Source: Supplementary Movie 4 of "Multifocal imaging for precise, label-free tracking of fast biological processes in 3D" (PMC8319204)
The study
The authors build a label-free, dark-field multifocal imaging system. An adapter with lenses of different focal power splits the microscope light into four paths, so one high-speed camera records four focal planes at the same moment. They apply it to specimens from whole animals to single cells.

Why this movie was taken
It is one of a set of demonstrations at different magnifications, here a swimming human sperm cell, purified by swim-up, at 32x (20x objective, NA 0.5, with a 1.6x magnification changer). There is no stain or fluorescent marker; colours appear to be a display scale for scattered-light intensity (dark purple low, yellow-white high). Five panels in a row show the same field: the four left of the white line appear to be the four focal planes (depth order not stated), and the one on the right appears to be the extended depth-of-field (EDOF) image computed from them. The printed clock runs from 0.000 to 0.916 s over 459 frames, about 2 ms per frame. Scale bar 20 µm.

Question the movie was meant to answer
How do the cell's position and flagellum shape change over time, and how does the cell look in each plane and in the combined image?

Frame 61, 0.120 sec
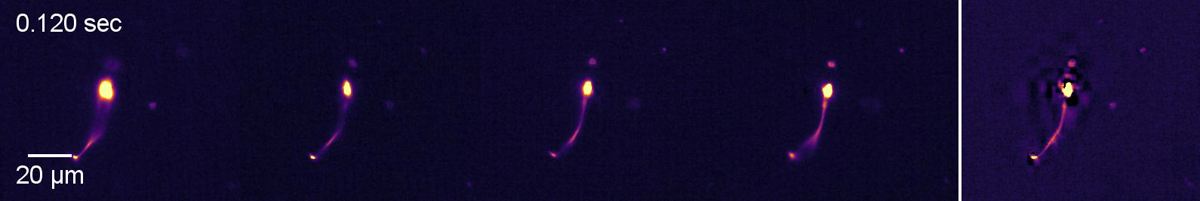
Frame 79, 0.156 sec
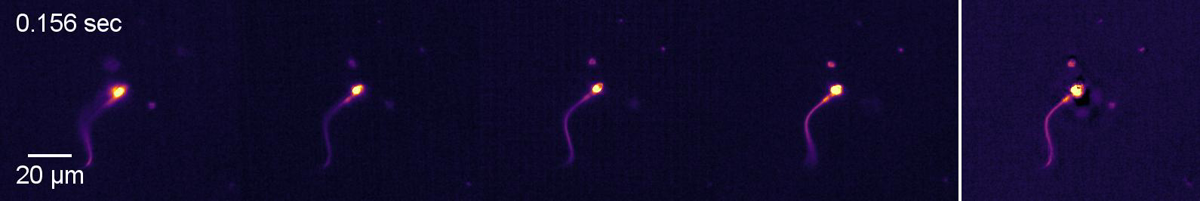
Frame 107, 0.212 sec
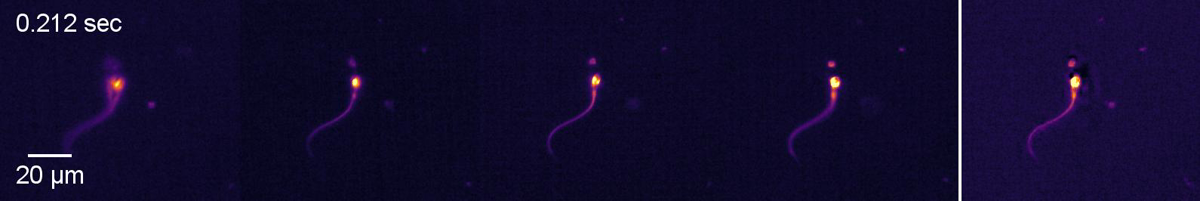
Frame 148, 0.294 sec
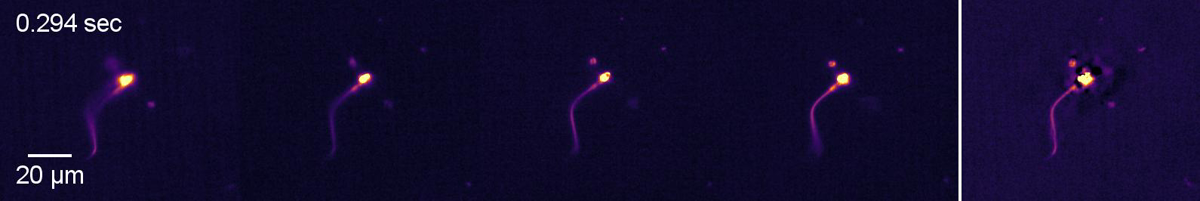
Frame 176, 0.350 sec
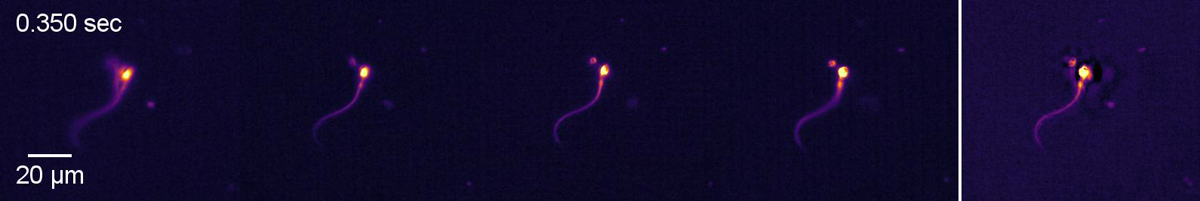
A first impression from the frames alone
Head yaw is a sawtooth: a quick swing one way and a two- to three-fold slower return. By eye across the contact sheets, the head jumps to one side within roughly 25-45 ms (for example 0.120-0.156, 0.260-0.294, 0.392-0.418, 0.522-0.574, 0.810-0.834 s), then drifts back over roughly 80-100 ms. The fast swing always goes the same way. A symmetric beat rolling half a turn per beat, giving only 7.4 and 22 Hz, should look the same but mirrored half a slow cycle later, so the two swings should last equally long. The sawtooth needs an even component near 15 Hz, which the notes say is nearly absent in tail curvature. Inference: the cell may have an asymmetric or non-planar beat, a nearby wall, or uneven rolling. The apparent forward bursts during the fast swing may be part of the same asymmetry and depend on which path axis is used.

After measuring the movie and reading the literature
Sperm head shifts sideways unevenly, yet turns evenly
In one swimming human sperm the head takes twice as long to reach its left extreme as its right one, but its front end turns almost evenly; a small (about 0.3-0.4 micrometre) sideways shift on each tail beat, on top of a flat-topped swing, produces the difference.

The first reader saw the sperm head jump to one side and drift back slowly. For head position, tracking confirms this in one cell: in 6 of 6 swings the head takes 88-100 ms to reach its left extreme, and in 6 of 6 it takes 42-46 ms to reach its right one. The timing holds in three focal planes, at three thresholds and for different path fits.

What would settle the cause could not be measured: distance to a wall, calibrated depth and 3D roll. What follows describes the waveform.

The motion is not a sawtooth in yaw. Midpiece angle is nearly symmetric: 24 degrees at 7.3 Hz, 8 at 22 Hz and about 0.5 at 15 Hz. The noisy head axis is less clean, with 3 degrees at 15 Hz. Head position is flat-topped, with both plateaus sloping left, so the extremes fall late on one side and early on the other. Odd harmonics alone give equal 68 ms swings; including the even ones gives 90 and 46. A 0.40 µm component on a 2.3 µm swing is enough.

That component is well above neighbouring frequencies at the head and up to about 9 µm behind its centre, but not convincingly further back; static beads show 0.08 µm or less. The reader's refutation was equal swings at the neck, and neck swings are nearly equal, slightly reversed: 60-66 ms left, 68-82 ms right. Yet the neck carries its own 0.3 µm shift, so a bright spot sliding over a turning head is unlikely to be the whole story, although head brightness does pulse once per beat. Path-axis error is excluded by rotating the axis. Depth-to-sideways optical coupling is not excluded: plane ratios at the head also vary mainly at 15 Hz.

A symmetric beat rolling exactly half a turn per beat should give only odd lateral harmonics (inference), so the reader was right that an even component is needed. Uneven rolling or a surface could supply it. The path curves by 41 degrees, but the nearly straight swimmer in Movie 5 also has a once-per-beat component. Its swings are 52-60 ms left in 17 of 18 and 44-56 ms right in 16 of 18, so the two-fold ratio does not repeat.

The paper shows head wiggle only to compute speed, and reports rolling and curvature harmonics for other cells. Mouse sperm already show half-roll-per-beat swimming with skewed excursions and a head flash. This is a small new case of known rolling kinematics.

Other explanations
1. Bright centroid sliding over a rotating head. FOR: head brightness pulses mainly at 15 Hz (0.21 vs 0.05 log units); neck swings are nearly equal, which meets the reader's own refutation; the shift is larger at the head (0.40) than the neck (0.31). AGAINST: the neck ridge carries its own 15 Hz shift above background at similar phase, and head thresholds agree. About 12% as sole cause; it may explain the head's excess. Caveat: neck position is defined by distance from the head centroid, so the two are not fully independent.
2. Wrong path axis. Turning the axis by -60 to +60 degrees leaves 0.36-0.42 µm at the head and 0.28-0.39 at the neck; path degrees 2-5 change nothing. About 2%.
3. Stage vibration or plane misregistration. Static beads move 0.01-0.08 µm at 15 Hz and single planes agree. About 2%.
4. Depth-to-sideways optical coupling. Head plane ratios vary mainly at 15 Hz (0.13 vs 0.04-0.06) and one neck ratio does too (0.31 vs 0.18), which is for it; further back the ratios are mostly 7 Hz. Uncalibrated and not excluded, about 25%.
5. Beat asymmetry in the cell frame alone. With exactly half a roll per beat, a beat-periodic asymmetry gives only odd lateral harmonics (symmetry argument, inference), so it needs a wall, inexact roll or beat alternation as well.

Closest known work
Nearest opened: PMC4354980 (passages and first results section): mouse sperm head tracking; alternating, skewed lateral excursions with forward and retrograde episodes, half roll per beat, a head flash each beat; says published human tracks stagger too. Same: half-roll timing and head flash. Left as new: a fixed left-right difference in the timing of head position in one human cell, with near-even yaw.
PMC8249298 (passages): human sperm near a surface, twisted-ribbon head paths, one-way rolling; warns that 2D projections mix rolling frequencies.
PMC11809349 (passages): simulations; rolling filters asymmetry out of the path and it shows in head orientation. Here the imbalance is in position.
PMC8387022 (passages): bovine sperm, rapid irregular rolls.
PMC10729817 (passages): conserved human head rotation.
PMC6199306 (passages): bovine head spin.
PMC5680276 (search abstract only): tethered human sperm steer with a beat second harmonic.

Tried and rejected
First-pass neck tracking was coarse; sub-pixel ridge tracking replaced it. The first Movie 5 crop failed and was redone, with a saturated blob, 4 ms sampling and an assumed 0.78 µm/px. The lab-versus-path direction of the 15 Hz shift was unstable. My earlier claim that the front half of the cell shares the shift, to 14 µm, was narrowed after the off-frequency test. Wall distance could not be measured; plane ratios are uncalibrated.

